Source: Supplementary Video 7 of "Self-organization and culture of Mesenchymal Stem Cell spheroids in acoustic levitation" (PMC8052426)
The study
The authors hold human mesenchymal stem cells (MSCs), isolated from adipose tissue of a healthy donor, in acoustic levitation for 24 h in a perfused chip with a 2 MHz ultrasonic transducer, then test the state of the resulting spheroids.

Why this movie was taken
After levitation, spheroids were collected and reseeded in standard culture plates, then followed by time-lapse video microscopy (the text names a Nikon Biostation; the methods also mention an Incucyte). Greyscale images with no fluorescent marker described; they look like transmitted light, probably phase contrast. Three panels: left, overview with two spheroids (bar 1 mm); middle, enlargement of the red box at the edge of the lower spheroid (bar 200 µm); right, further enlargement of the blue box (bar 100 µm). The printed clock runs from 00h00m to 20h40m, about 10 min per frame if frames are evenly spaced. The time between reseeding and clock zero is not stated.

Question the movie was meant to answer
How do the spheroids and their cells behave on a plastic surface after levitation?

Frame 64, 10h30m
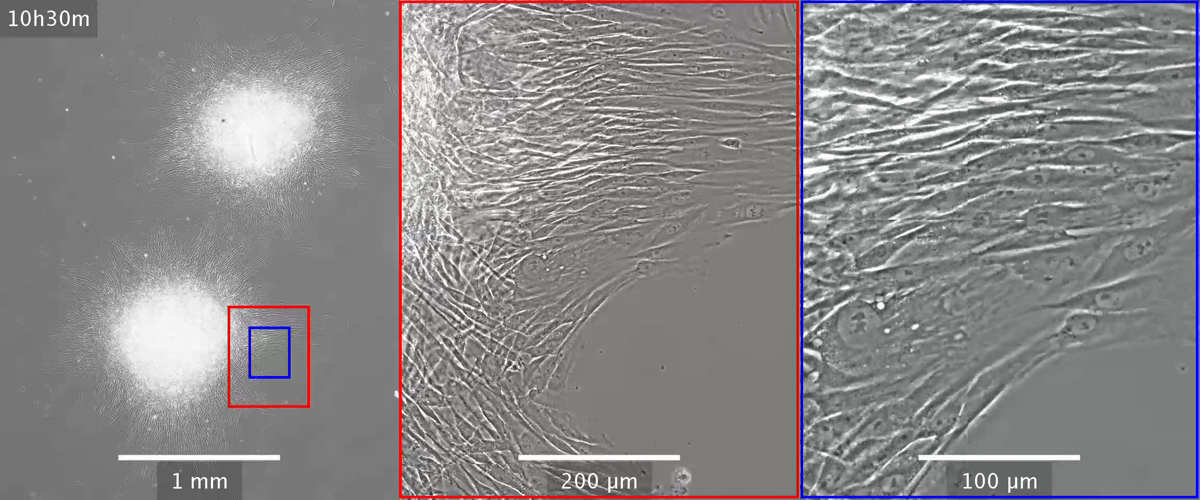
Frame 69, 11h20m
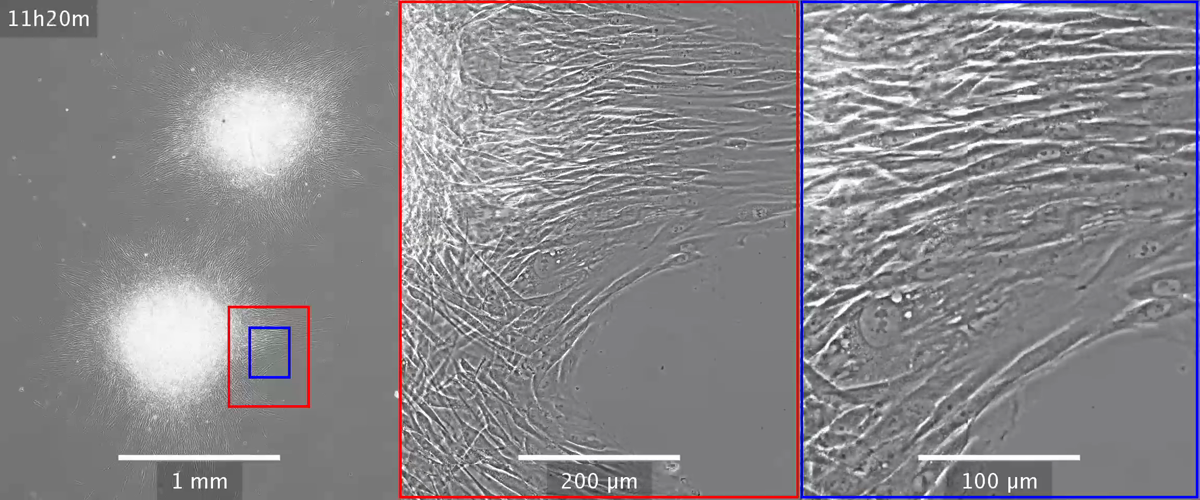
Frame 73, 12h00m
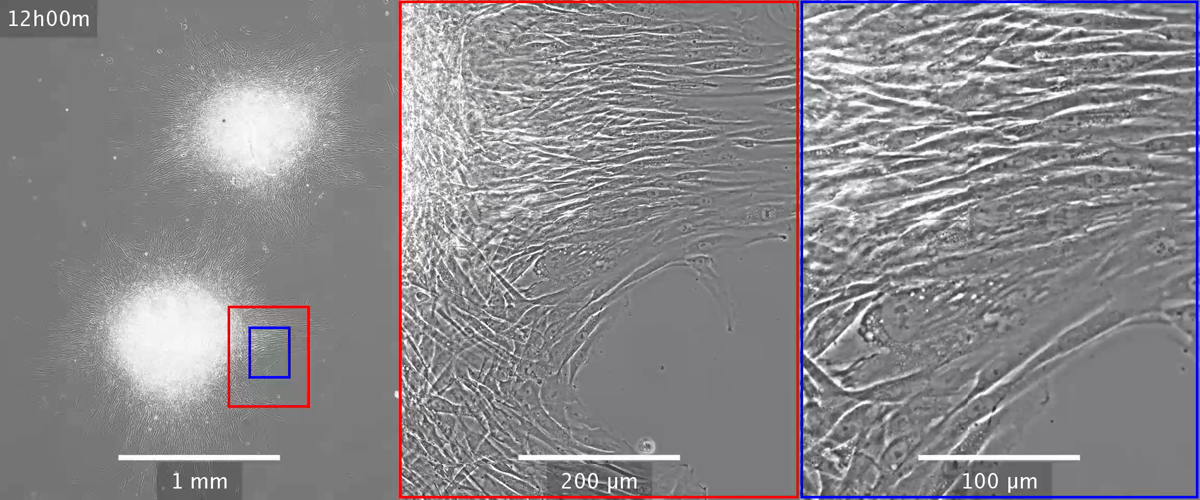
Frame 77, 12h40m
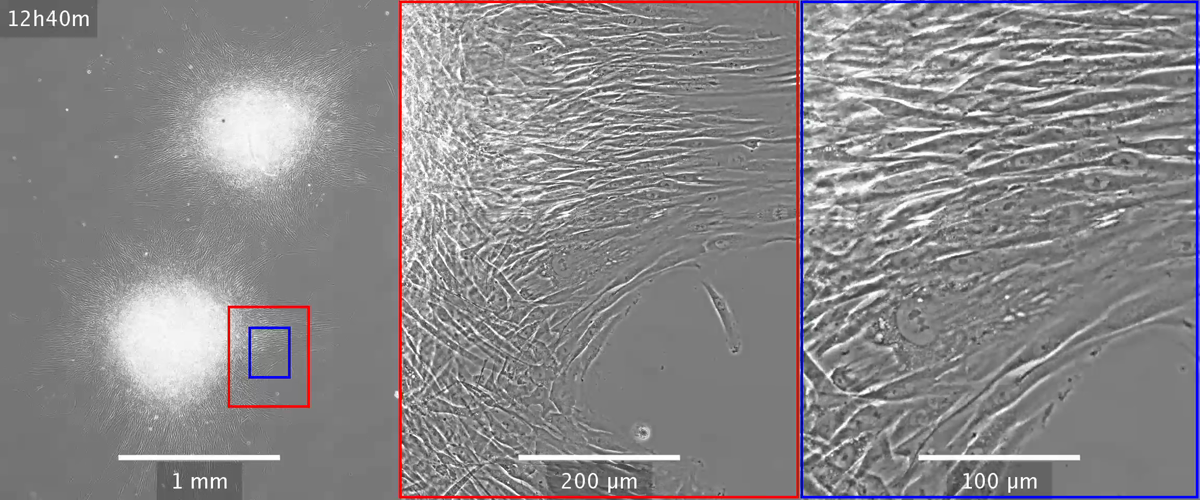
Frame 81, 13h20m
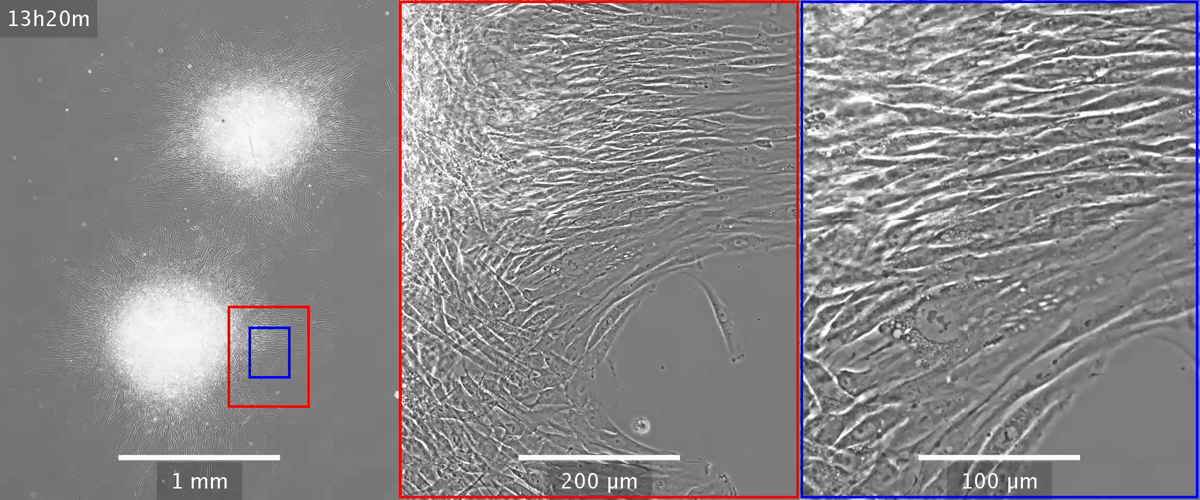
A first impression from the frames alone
A rounded body stays unspread on plastic for hours, then changes shape only after the sheet touches it. Seen: it drifts in at 09h40m, remains round for about 5 h although a neighbouring free MSC spreads on the same plastic, is reached by the wall at 14h40m, becomes comma-shaped by about 16h00m and remains between thin processes to the end. Inference: contact with cells or their matrix may rescue attachment of a weakly adhesive cell. Alternatively it is a dying cell being dragged or engulfed, or a different cell type.

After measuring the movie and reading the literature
Drifting round body taken into the cell sheet
One round body drifts in, fails to spread for five hours and is then taken into the advancing stem-cell sheet; it may be a dead or dying cell being cleared, but the movie cannot prove that or rule out a living cell that was rescued.

What cannot be settled comes first. There is one event, no death marker, no depth information and no identified green label, and the best available control weakened my first argument.

When spheroids of mesenchymal stem cells are put back on plastic, cells crawl out as a sheet. Here a bare bay in that sheet slowly fills, and at 09h40m a round granular body drifts in. The first reader asked whether touching the sheet rescued its attachment.

The body is real, and the only one of its kind that I found in the enlarged panel (1 of 1). It is about 17-20 um wide and from frame 75 to 86 sits almost still as a near-perfect disc (phase aspect ratio 1.08-1.17). At 14h40m it jumps about 15 um onto the wall, and over the next hour the phase-bright object becomes a comma, then a spindle.

Two details need correcting. The sheet's ruffling lower edge had already abutted or nearly reached it at 10h30m-11h40m, without spreading. And the neighbouring 'free' cell was never floating: it crawled out of the wall already spread.

Supplementary Video 4 shows the same field and clock in green. The body is intensely bright, and its core stays round (aspect ratio 1.03-1.17) while the phase outline stretches to 2.4. I first took this as proof that it did not spread. But the fully spread crawling cell also has a small green patch, only somewhat longer (1.36-1.93), so the test does not discriminate. What does differ is brightness, roughly 8-10 times at the peak.

Other evidence still leans towards a dead or dying cell. The first 'tail' is continuous with a sheet-cell margin present before contact. Two dividing cells in the sheet are dim in green and flatten again within about 0.5-1.5 h. After about 18h the body becomes a granular patch and dims by roughly a quarter. Against this, a neighbouring nucleus slides past the body, so no single host is shown, and the late flattening could be slow spreading.

I put capture of a non-viable body at about 0.6, rescue of a living cell at about 0.2; uptake into a cell is not shown.

I found no comment on this event in the passages, all three figures or the supplement. The nearest opened paper, PMC7864402, shows adherent mesenchymal layers taking up dead cells of their own kind; MSC efferocytosis is also known (PMC10349065). At most this is one more example of a known behaviour.

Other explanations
1. Contact or cell-made matrix rescues attachment of a viable, weakly adhesive cell: about 0.2. For: elongation within about 40 min of contact, two aligned processes, late flattening, and a spread living cell also keeps a compact green patch. Against: earlier encounter had no effect, no spread nucleus seen in it, final state granular and dimming. The 2 sheet cells seen dividing respread within about 0.5-1.5 h and are dim in green.
2. Overlap only, an unchanged sphere on a sheet-cell edge: about 0.12. For: early tail is a pre-existing margin. Against: it then travels with the sheet and loses its sphere after frame 108.
3. Different cell type (macrophage, lipid-laden cell): about 0.07. For: granular, bright. Against: no crawling of its own; standard MSC markers in the paper are population-level only.
4. Imaging artefact: below 0.01; matching positions in two channels.

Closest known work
Nearest: PMC7864402 (opened, passages): adherent layers of mesenchymal and epithelial cells internalise dead homotypic cells, mesenchymal at low rates. Same geometry; differs in deliberate heat killing and stained endpoints.
PMC10349065 (opened, passages): murine and human bone-marrow MSCs engulf neutrophils and apoptotic cells; differs in labelled added targets and no spheroid outgrowth.
PMC6695441 (opened, passages): 21 normal cell lines take up heat-killed cells of the same line.
PMC3312890 (opened, passages): time-lapse of astrocyte processes adhering to free-floating corpses and gathering them; same sequence, other cell type.
PMC5712531 (search abstract only): fibroblast efferocytosis known for half a century.
One search on contact or matrix rescue of rounded MSCs returned no match; that is not a proof of absence.
Left as new: only the setting, one unlabelled body at the edge of an MSC-spheroid outgrowth, with uptake unproven.

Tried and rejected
My own first argument, that a round green core proves the body did not spread, was tested on the isolated crawling cell and failed: that spread cell also has a compact green patch (its frames 88-94 segmented wrongly onto the panel border and are discarded). First tracker locked onto the scale-bar label and is discarded, as are frames 69-73 of a check. Dividing cells were too overlapped to measure green redistribution. A second compact green body in the sheet was followed from frame 30 to 84 and lost at a tile seam (similar spots beyond it); its origin was not seen, so it is not a repeat. Overview search for other stationary bodies linked mainly cell texture; nothing claimed. Tests needed but impossible here: death marker, z-stack, host membrane label, repeats.

